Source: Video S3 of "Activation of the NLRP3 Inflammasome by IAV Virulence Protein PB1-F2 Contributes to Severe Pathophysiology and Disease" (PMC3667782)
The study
The authors use viruses with or without PB1-F2, and a peptide from its C-terminal end (PR8 strain), to test how this protein affects inflammatory responses in mice, mouse macrophages and human blood cells.

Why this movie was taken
It is the drug-treated counterpart of movies of cells given peptide alone. Immortalized NLRP3-deficient mouse macrophages, stably reconstituted with NLRP3 and ASC-cerulean (blue), were treated with 20 µM Latrunculin A, an actin polymerization inhibitor used to block phagocytosis, for 40 min before PB1-F2 peptide labelled with pHrodo (red, brighter in acidic compartments) was added. ASC gathering into a compact speck is a standard marker of inflammasome formation. Single field; maximum intensity projection of 6 confocal planes, stated as every 6 min for 90 min. The file has about 10 frames; the printed clock runs 0 to 9 s, which does not match that interval and may only count frames. Scale bar 20 µm.

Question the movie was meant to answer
With actin polymerization inhibited, does red peptide signal appear in the cells, and does the distribution of ASC change or stay the same?

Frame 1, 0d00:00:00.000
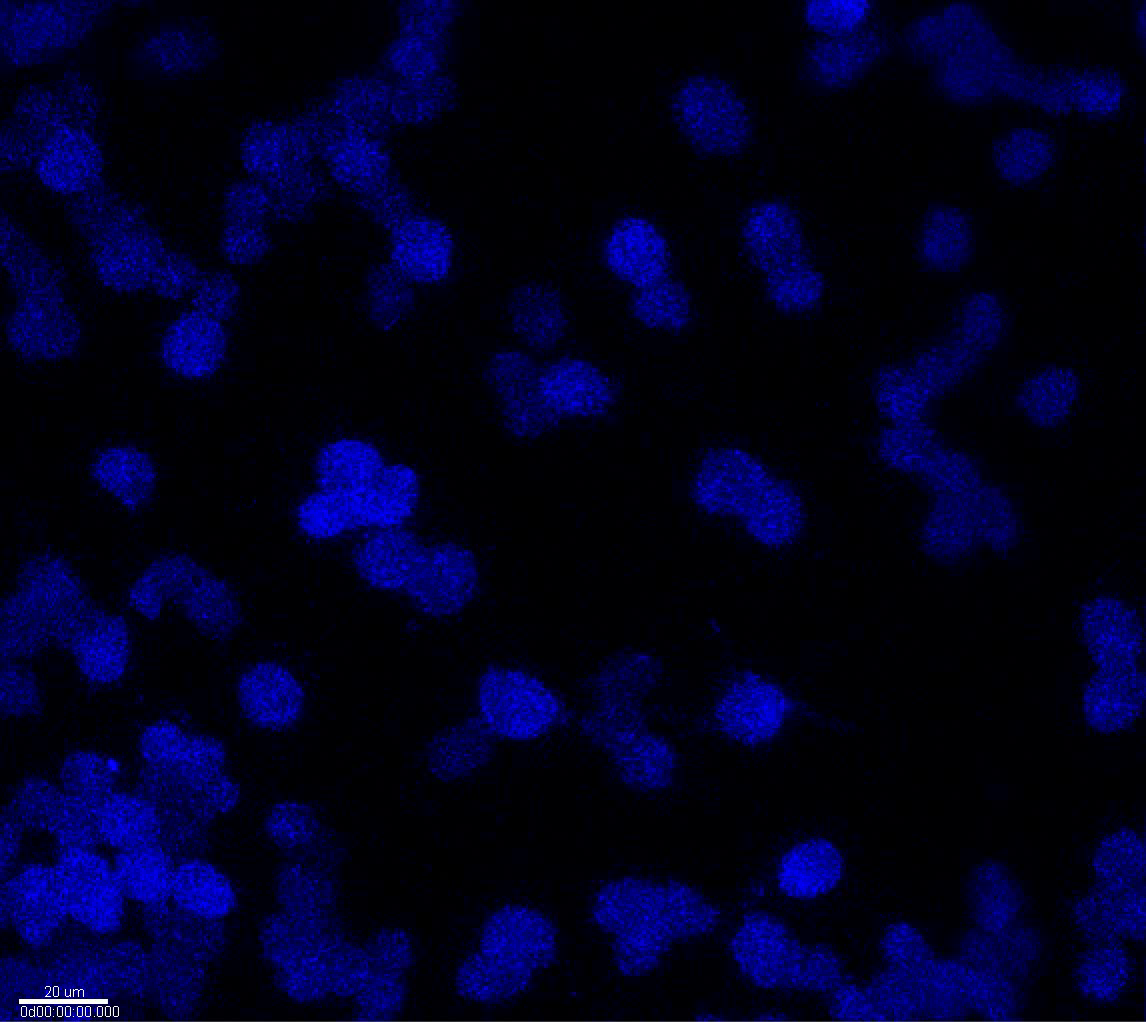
These macrophages hold the inflammasome parts in a resting, dispersed state: ASC-cerulean fills each cell diffusely, with no dark nucleus standing out, although a projection of several planes could hide one. From other work, activated NLRP3 nucleates ASC through pyrin-domain contacts, and ASC then polymerizes rapidly into usually one speck per cell of about a micrometre (PMC10411722), draining the diffuse pool and recruiting caspase-1, which matures IL-1β and can trigger pyroptosis.

Particulate or aggregated material often activates NLRP3 after phagocytosis, probably by damaging lysosomes. Engulfment needs actin to push membrane around the cargo; latrunculin sequesters actin monomers and blocks this. The experiment therefore asks whether PB1-F2 peptide still reaches acidic compartments, where pHrodo brightens, and whether ASC still assembles.

No pHrodo signal is visible yet, so no peptide is detectably in acidic compartments. Most separate cells are smooth and rounded, about 13–17 µm across, with few processes. In the companion peptide-only movies many cells start out angular, spread or spiky, so the smooth rounding here fits actin loss. Cells differ in ASC brightness, probably through expression level and focal depth. One bright spot, about 2.4 µm across and saturated, sits at a cell edge in the dense cluster. It could be a pre-existing speck or a fluorescent fragment; the peptide-only wide field also contains compact bright bodies at its start, so it is a baseline feature, not a response to internalized peptide.

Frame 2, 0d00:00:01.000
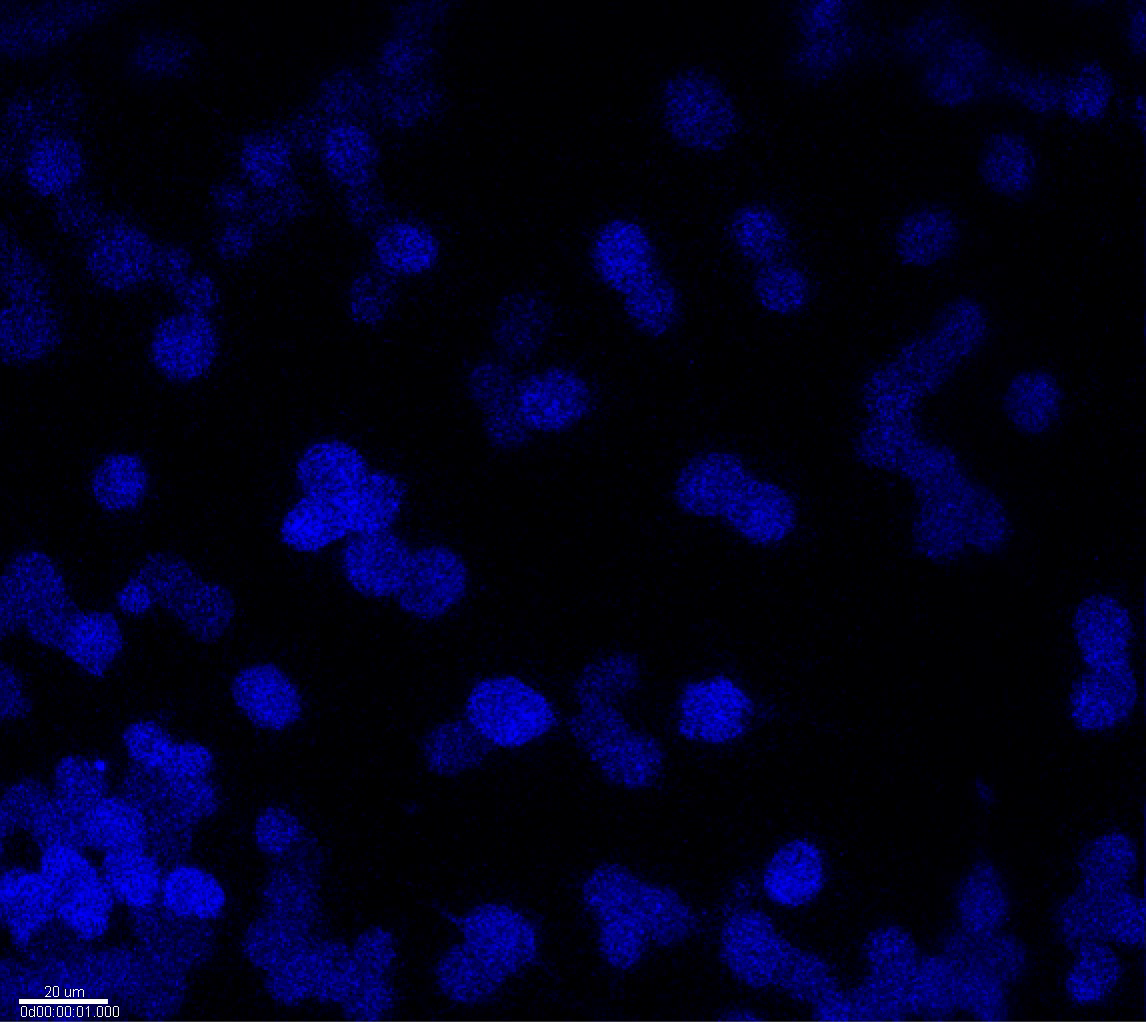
The macrophages keep ASC dispersed over this interval: ASC-cerulean still fills each cell, and no new compact speck appears, nor does any cell lose its diffuse pool. No pHrodo signal is detectable either, so there is no sign yet of peptide in acidic compartments. In the companion peptide-only movies pHrodo is also almost absent at the second frame, so the absence here is not yet informative.

The bright spot at the edge of the dense cluster persists beside the same cell, which supports reading it as a pre-existing structure. The whole field shifts sideways by about 3 µm and cells toward the upper field dim by about a quarter while lower cells do not, so this is probably a stage and focus disturbance rather than ASC loss.

One isolated bright cell lower in the field moves about 6 µm beyond that shared shift, far more than its neighbours, and its thin process is reduced to a short stub. Its body stays about 16 µm across and equally round. It is probably weakly anchored and swinging on a few contacts, with the process withdrawn or out of the imaged depth.

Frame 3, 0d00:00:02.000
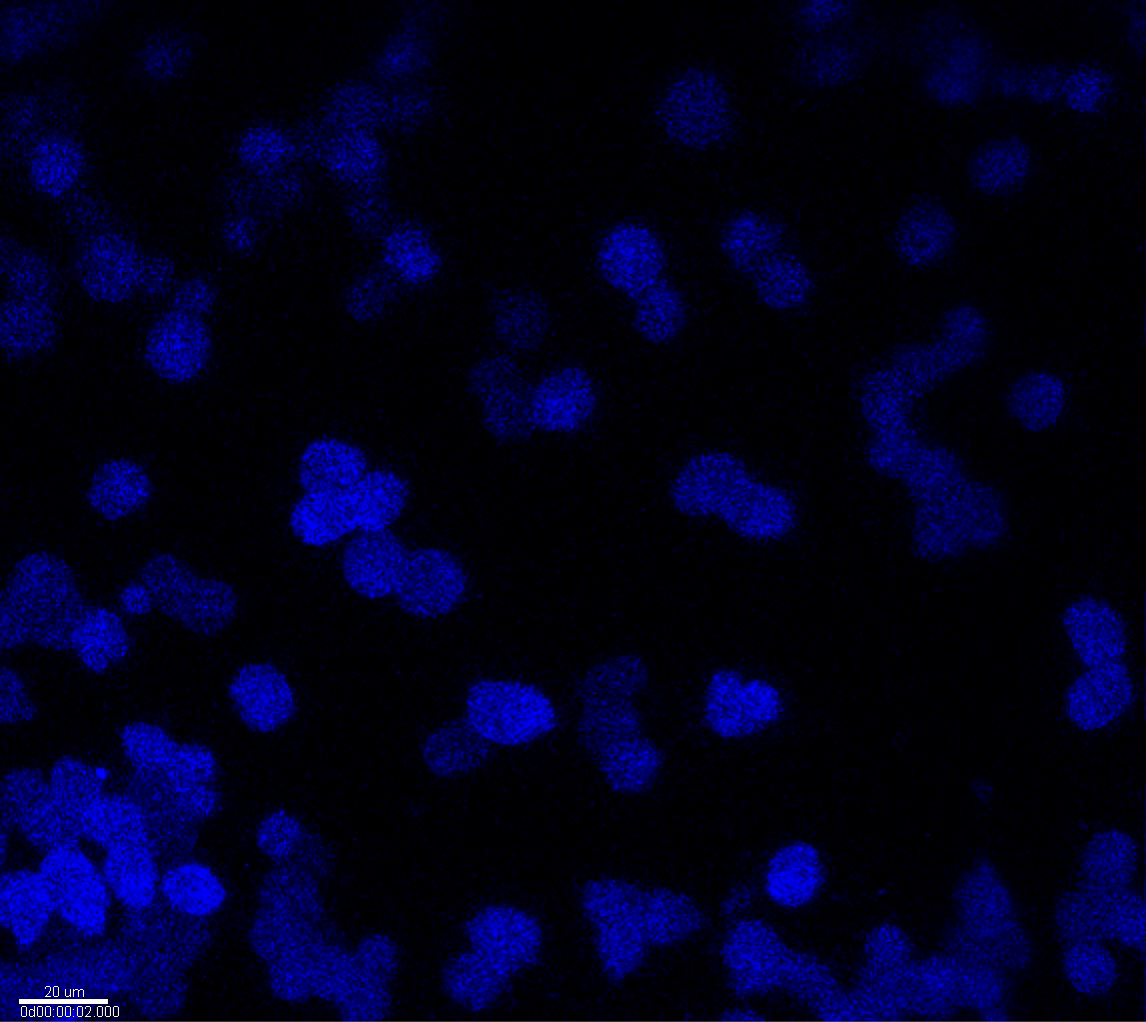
The macrophages still hold ASC dispersed. No new speck forms, no cell drains its diffuse pool, and the bright spot stays at the edge of the dense cluster. pHrodo signal is also still absent, so no peptide is detectably in acidic compartments. By the stated interval roughly 12 min have passed, still early for a firm negative.

The cells do change shape and position. The isolated bright cell noted earlier moves about 6 µm back, to within 2 µm of where it started, and goes from round to two-lobed, with ASC diffuse in both lobes. Moving away and back suggests a body swinging on a remaining contact more than steady retraction or migration. The second lobe may be a bulge where weakened cortex yields to internal pressure, or an overlapping cell turned into view. Completed division is unlikely, because cytokinesis needs an actin ring. A neighbour nearer the bottom loses its thin process, probably by retraction, though focus could hide it. Neither change involves ASC assembly.

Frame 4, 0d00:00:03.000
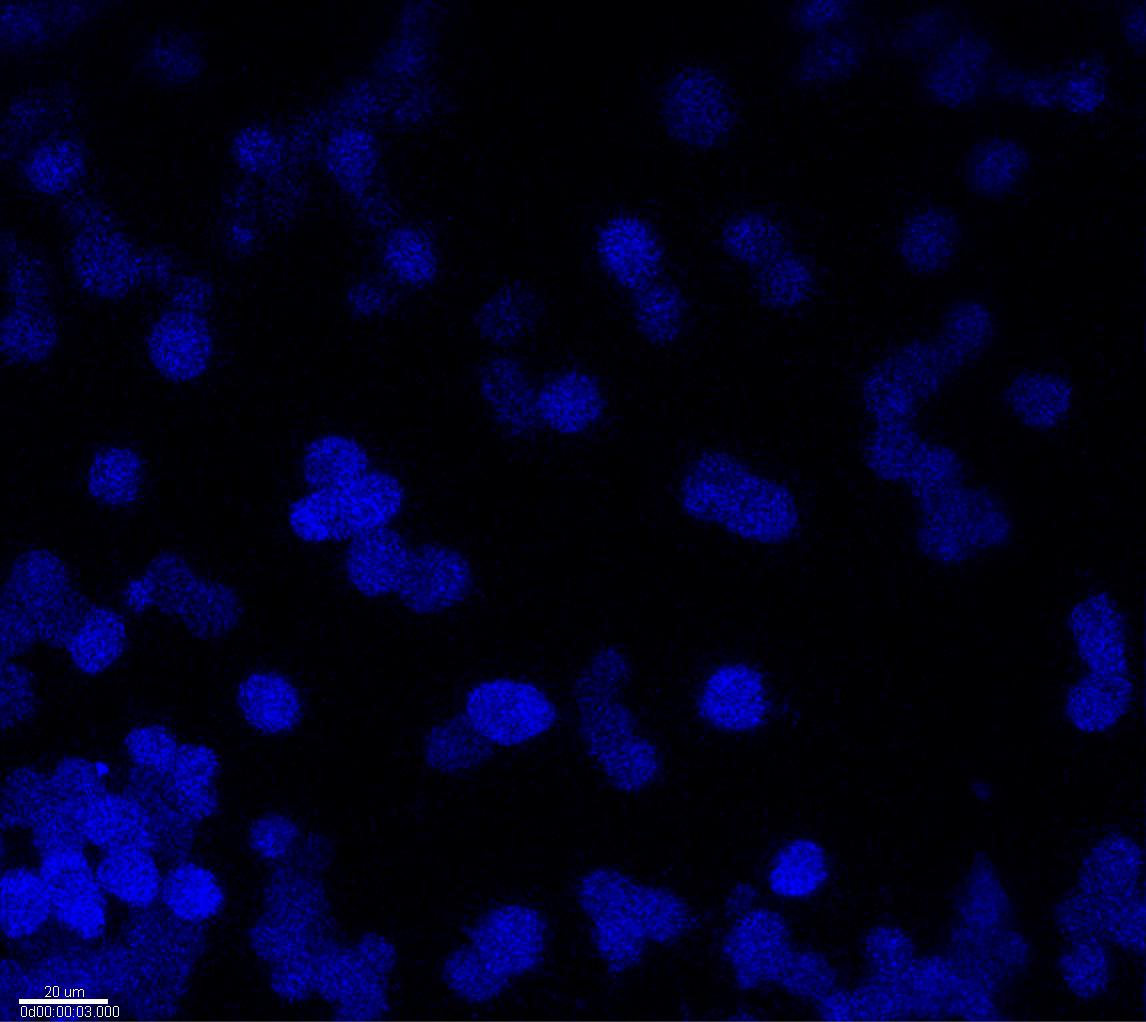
The macrophages still keep ASC dispersed: each body retains its diffuse ASC-cerulean, no new speck forms, and the bright spot in the dense cluster stays with its neighbours. pHrodo remains undetectable at about 18 min by the stated interval. Peptide outside cells or in neutral compartments would be dim, so this argues against much delivery to acidic compartments, not against peptide binding the surface.

The bright two-lobed cell is compact and round again, with ASC still filling it evenly. That reversal weakens division further. If the second lobe was a bulge, its withdrawal would be notable, because bleb retraction in other cells needs a rebuilt actomyosin cortex, so some contractility would have to survive latrunculin. A loosely attached cell turning, or an overlapping cell shifting beneath it, explains it equally well.

In the dense cluster, one elongated body becomes rounder, and an isolated cell above the cluster shifts about 3 µm, probably also through weak anchorage. None of these changes accompanies ASC assembly.

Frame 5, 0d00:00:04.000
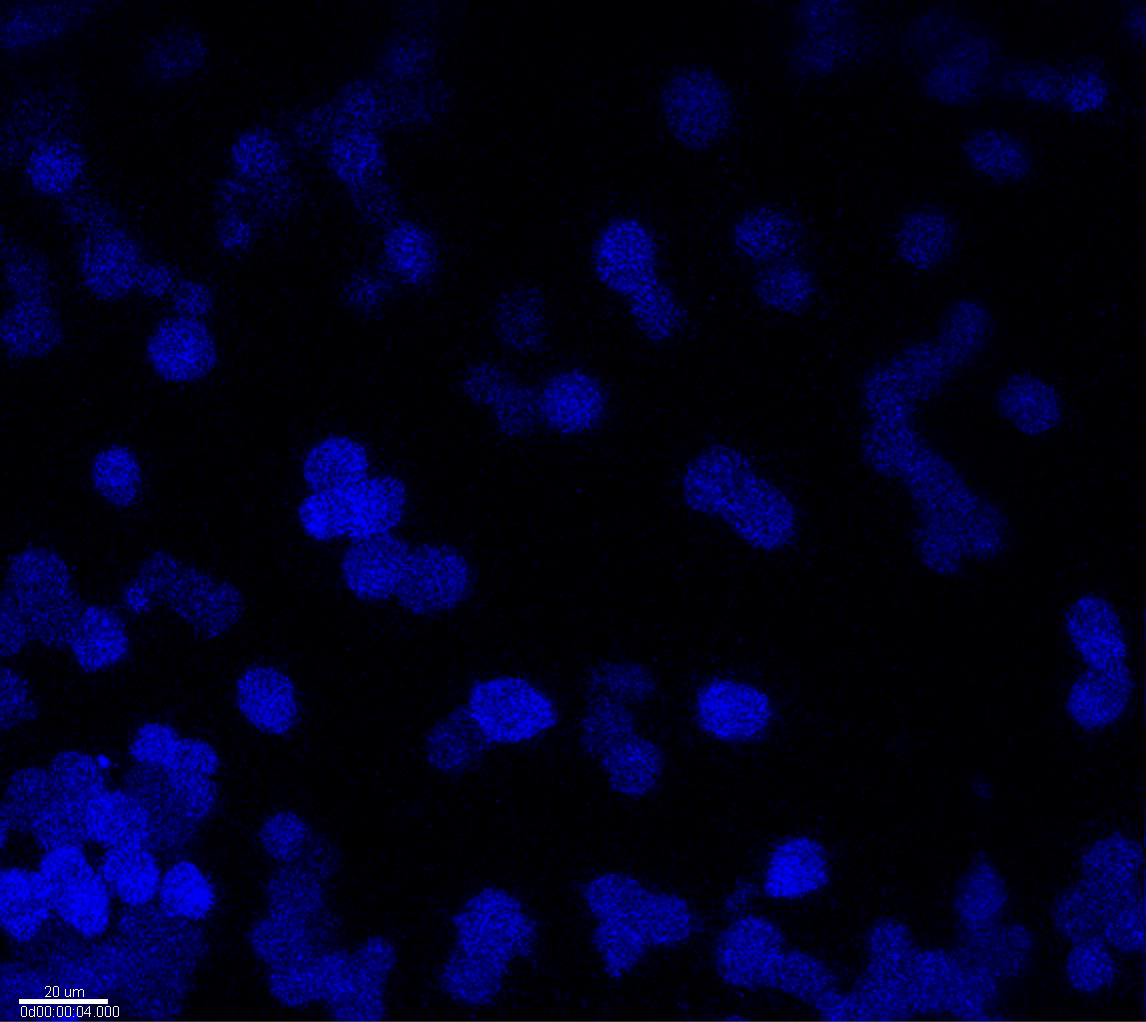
The macrophages keep their inflammasome adaptor unassembled: ASC-cerulean stays diffuse through each cell, with no new speck and no sudden loss of the diffuse pool. Its one old bright spot shifts only about 2 µm, in step with the cell whose edge it sits on, so it is probably attached to it. pHrodo is still undetectable at about 24 min by the stated interval. In the companion peptide-only movies several cells already carry pHrodo puncta by this frame, so uptake here is at least delayed, which fits a block by latrunculin.

The cell bodies still deform. Below the centre, an isolated bright cell goes from round to oval and moves about 3 µm, while the upper part of a dim neighbouring group bends sideways. A two-lobed body near the bottom also rearranges, its upper lobe shifting about 5 µm. These small local changes probably reflect soft, loosely anchored cells turning or settling, though residual cortical contractility remains possible. ASC stays dispersed throughout, so changing shape alone is not triggering assembly.

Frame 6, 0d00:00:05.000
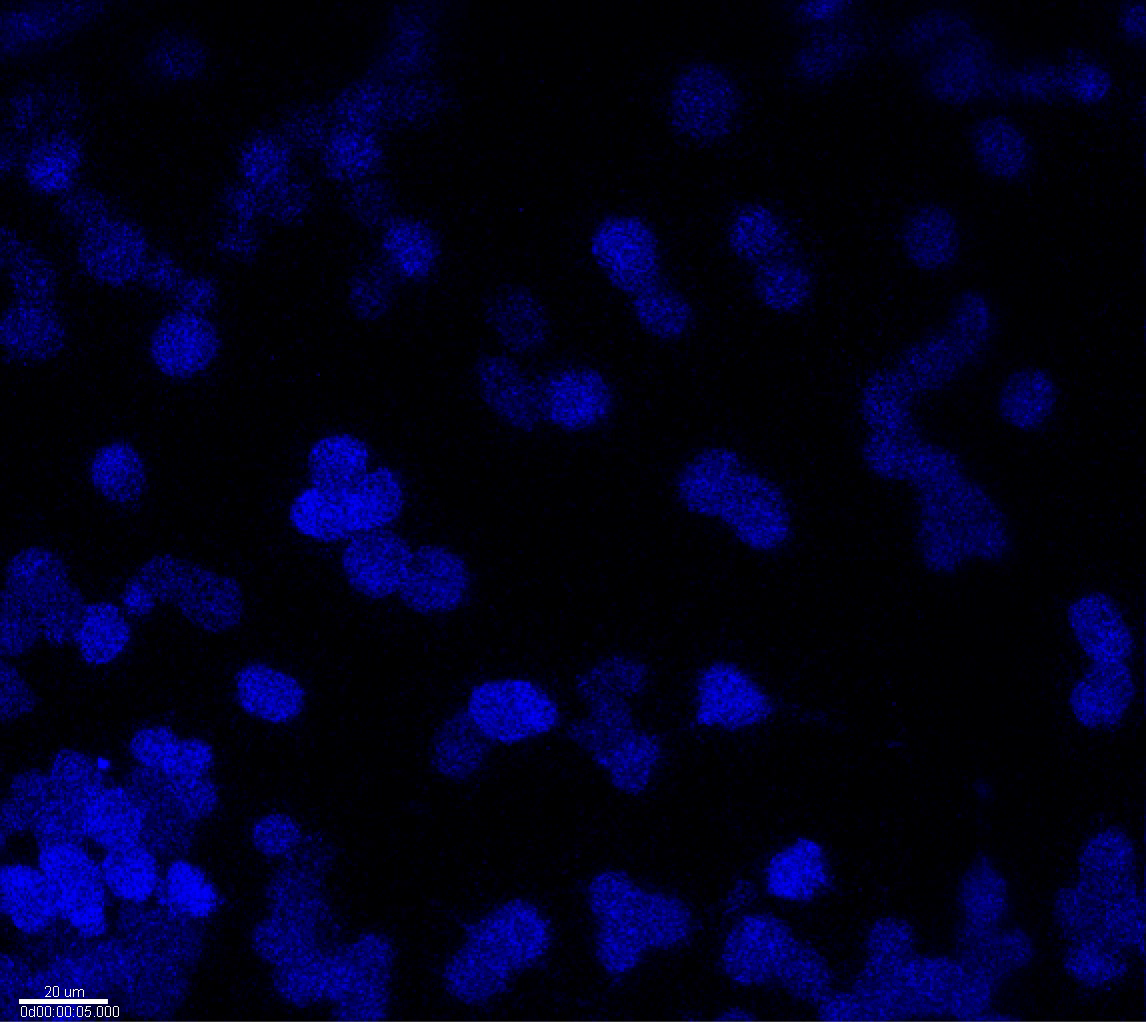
The macrophages still hold ASC dispersed at about 30 min by the stated interval. No new speck appears and no cell loses its diffuse pool, while the old bright spot stays with the dense cluster. pHrodo remains undetectable, so there is still no sign of peptide reaching acidic compartments.

The isolated bright cell below the centre, oval before, becomes angular. A thin process about 12 µm long runs from one corner, in nearly the same place and direction as the one it had at the start, and a fainter trace marks the opposite corner. These could be tethers still attached to the substrate or a neighbour, pulling the soft body into corners. In other latrunculin-treated cells, microtubules can support such thin arms after the actin cortex collapses. Cell edges across the field are no sharper than before, so a general focus change does not explain the return. The old tether may have moved back into the imaged depth as the body tilted, or a new protrusion may have grown; the first would make loss of the earlier process a matter of depth, not withdrawal.

Near the bottom, the two-lobed body tilts and its upper lobe swings about 5 µm, again without ASC assembly.

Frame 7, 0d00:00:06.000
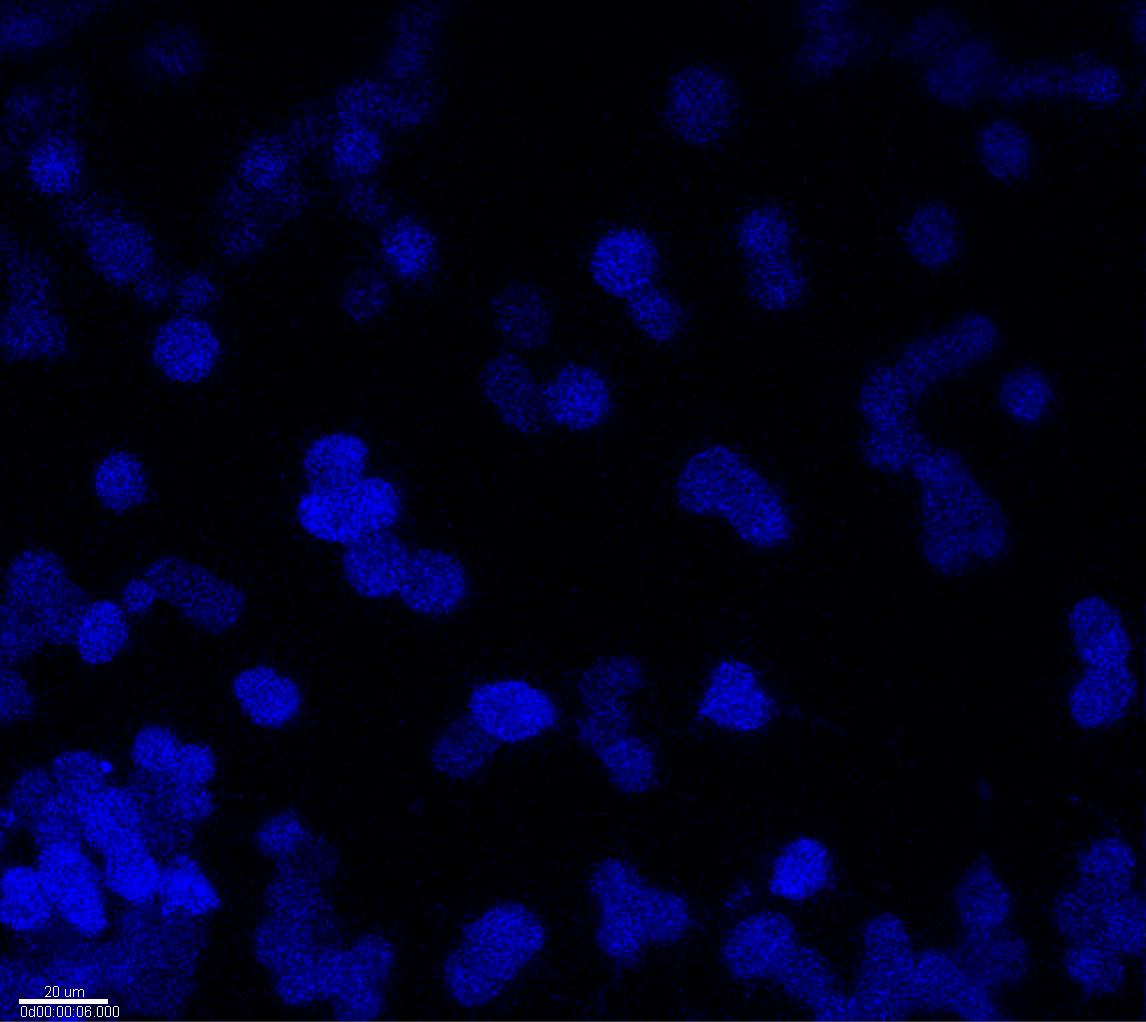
The macrophages still keep ASC unassembled: the diffuse pool persists in every cell that can be followed, and no convincing new speck forms. A faint compact patch appears at the cut-off edge of the dense cluster, but it is dimmer than the old spot and could be part of a cell moving into view. pHrodo remains undetectable, at about 36 min by the stated interval, or nearer 60 min if these ten or so frames span the full 90 min. The companion peptide-only cells carry abundant pHrodo puncta by the seventh frame, so slow delivery is now a weaker explanation than blocked uptake.

Within the dense cluster, cell bodies press closer together, and the cell beside the old bright spot now touches it. Contact alone does not show whether the spot is bound to that cell; it could be debris or an extracellular speck.

The angular cell below the centre keeps its corners and its thin process, which is about as bright as before, so tethers could still be holding its shape. Near the lower right edge of the field, another cell now shows a short curved process of roughly 12 µm with a brighter tip. Neither needs much actin if microtubules support them, which is a guess.

